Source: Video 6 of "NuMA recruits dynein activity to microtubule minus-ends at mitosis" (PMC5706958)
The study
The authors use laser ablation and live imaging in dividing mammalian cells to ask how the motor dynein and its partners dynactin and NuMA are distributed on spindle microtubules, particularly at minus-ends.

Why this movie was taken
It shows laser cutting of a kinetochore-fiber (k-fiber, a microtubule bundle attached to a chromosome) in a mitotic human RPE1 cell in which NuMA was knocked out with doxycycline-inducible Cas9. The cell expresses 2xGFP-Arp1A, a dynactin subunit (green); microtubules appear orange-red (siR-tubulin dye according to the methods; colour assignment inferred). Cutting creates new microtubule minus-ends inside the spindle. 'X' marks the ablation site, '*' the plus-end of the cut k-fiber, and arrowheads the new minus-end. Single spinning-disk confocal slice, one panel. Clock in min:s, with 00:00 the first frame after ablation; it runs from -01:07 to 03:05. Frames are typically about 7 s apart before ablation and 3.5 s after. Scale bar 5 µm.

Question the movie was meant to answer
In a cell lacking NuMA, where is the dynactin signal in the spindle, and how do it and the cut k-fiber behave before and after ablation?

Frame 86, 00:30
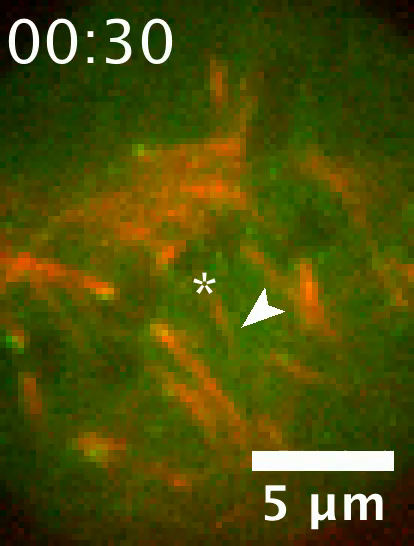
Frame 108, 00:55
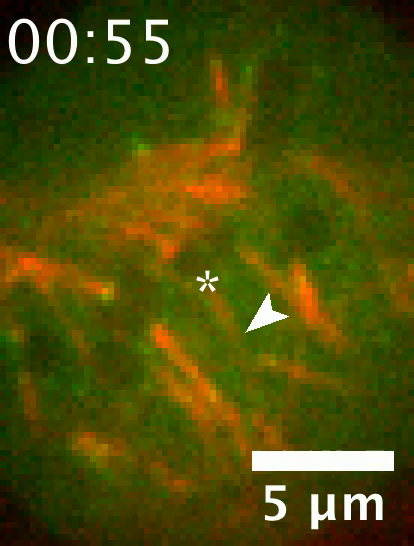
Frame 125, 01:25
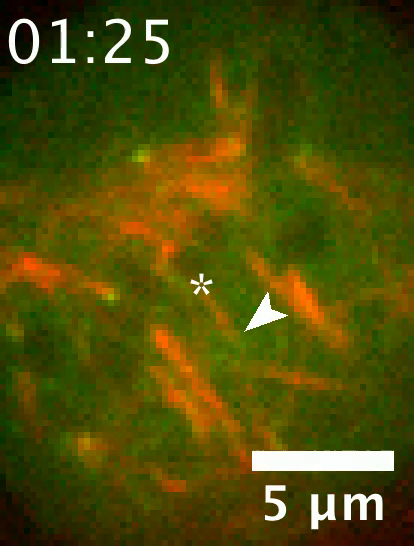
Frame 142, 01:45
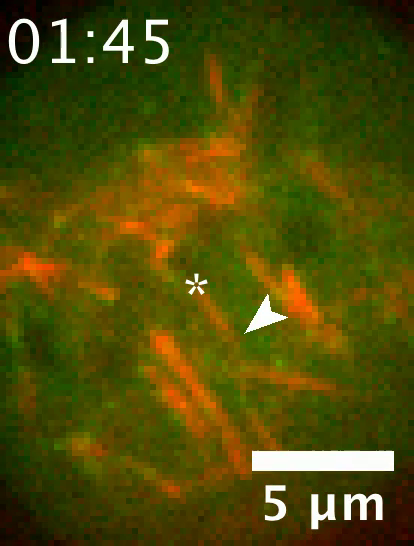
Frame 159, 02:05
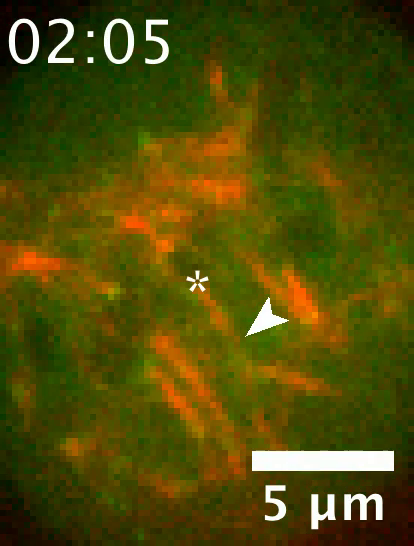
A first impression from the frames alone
The probable outer piece survives the cut and turns to a shallower angle. A thin segment on the outer half's line is faint at 00:04, clear by 00:55 and still present at 03:05. It seems to lie at a shallower angle after about 01:25 than the outer half did before the cut, while the stub keeps its steep angle. From other ablation work, a piece with freshly cut plus-ends should depolymerize within seconds to tens of seconds. Survival suggests mixed polarity, stabilized or capped plus-ends, an incomplete cut or an overlapping second fiber. Its independent turning suggests that it was mechanically released from the stub but is held at its far end.

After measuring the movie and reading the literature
Fibre beyond the cut persists, barely turns
After a laser cut in one NuMA-lacking dividing cell, the microtubule line on the far side of the cut stays visible for three minutes, but its early faintness is largely bleached dye recovering and its turn had already begun before the cut.

What cannot be tested comes first: single slices give no depth or polarity, there is no photomark, and none of the movies shows a NuMA-positive RPE1 cell being cut. So what the surviving line is, and whether NuMA matters, stays open.

When a k-fibre is severed, the chromosome-side half keeps stable minus-ends, while the pole-side half gains new plus-ends and, in PtK2 cells, quickly depolymerises (PMC10348741). The first reader saw a line on the pole side that survived three minutes and seemed to swing.

Survival is real in this ablation: the line is present in 24 of 24 distinct post-cut images. Its contrast is about 0.6 of the earlier level at first and climbs to about 1.1, while a blank position stays flat.

The fading and return are largely dye bleaching by the ablation light: uncut neighbours and the background dim and mostly recover. But not wholly. On a matched measure the outer line drops to 0.57 and two uncut neighbours to 0.82 and 0.86, so roughly 30% was lost beyond bleaching and later made up. A fibre 5.7 um away also dropped to 0.63, so distance alone does not predict dimming.

The turn does not date from the cut. The fibre was bent, and was flattening at 9.4 degrees per minute before ablation against 2.3 after; the earlier trend predicts 18.4 degrees at 00:00 and 18.8 was measured. The outer stretch hardly changes, 18 to 16 degrees. A slow turn of the inner part continues. This does not support mechanical release as the cause.

At about 01:35-01:45 the line extends inward by roughly 0.8 um and nears the stub. Regrowth, dye recovery and focus all fit.

Among four other movies, both knockout RPE1 cells keep a line (late contrast 1.07 in Video 7; 0.62 in Video 5, where a parallel fibre existed before the cut), and both PtK2 cells lose most of it (0.23 and 0.32). This contrast favours a special outer half in knockout RPE1 cells, and one PtK2 spindle was also unfocused. But cell line, genotype and geometry change together and the numbers are three against two.

I infer, at about 45%, that other microtubules share the outer line; spared microtubules, stable plus-ends and a drifting fibre remain possible. Microtubules that outlive a k-fibre cut are known near sister kinetochores (PMC4728446). The source paper does not discuss the outer piece, and Fig. 4A crops most of it away. EB3 mapping and z-stacks in knockout and control RPE1 cells would decide.

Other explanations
1) Incomplete cut, microtubules spared, about 20%. For: bleaching peaks at X, so the gap is partly optical; stub and outer line look joined late. Against: gap contrast near zero at 00:00; small position step on the outer line.
2) The pole-side piece was fully cut but its new plus-ends are stable, capped or regrow, about 20%. For: persistence in 3 of 3 knockout RPE1 ablations against fading in 2 of 2 PtK2 ablations with the same dye, one of them (Video 4) also unfocused by p50; inward extension at about 01:35. Against: cell type, NuMA status and spindle geometry differ together; Video 5 is ambiguous; the extension may be recovery or focus. The dye alone does not explain it, since PtK2 pieces fade with siR-tubulin too.
3) A different fibre moving into the plane, about 15%. For: late brightness above pre-cut, 0.6-0.9 um movement, uncut bundles change too (thin upper fibre to 1.34). Against: the line can be followed image by image from 00:00.
Separately, mechanical release with a held far end as the cause of the turn, about 10%: a 0.15 um step at the cut is for it; the faster turn before the cut and the continuous angle at 00:00 are against it.

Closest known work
Nearest: PMC10348741 (opened, passages): PtK2 k-fibre ablation, control and p50-unfocused; the pole-side segment with new plus-ends quickly depolymerises while the stub regrows. Same assay, opposite fate of the outer piece; differs in cell line, NuMA knockout and tubulin label. What is left as new is only a persisting pole-side line in 3 knockout RPE1 ablations, identity unknown.
PMC4728446 (opened, passages): cutting k-fibres in HeLa and PtK1 shows linked non-kinetochore antiparallel microtubules that remain after the cut. Same kind; different place (between sister kinetochores).
PMC6635507 (opened, passages): siR-tubulin k-fibre ablation in LLC-PK1; passages do not report the outer piece.
PMC9398449 and PMC9365394 (abstracts only): about half of human kinetochore microtubules do not reach the pole.
PMC5706958 (source, opened): does not report it.

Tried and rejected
Fixed-window ridge fitting jumped to a bright neighbour; replaced by a continuity tracker. My first estimate of 10-25% extra loss used the box measure only; the matched line measure gives about 30%, so the bleaching claim was narrowed. Clock labels for the post-cut bins were recomputed from the frame-to-clock table. Two matched neighbour lines and Video 1's reference line failed because the fibres moved or were misplaced. Video 7's angle was too noisy. Stub angle was judged by eye only. Searches for the 2014 ablation papers did not return them.

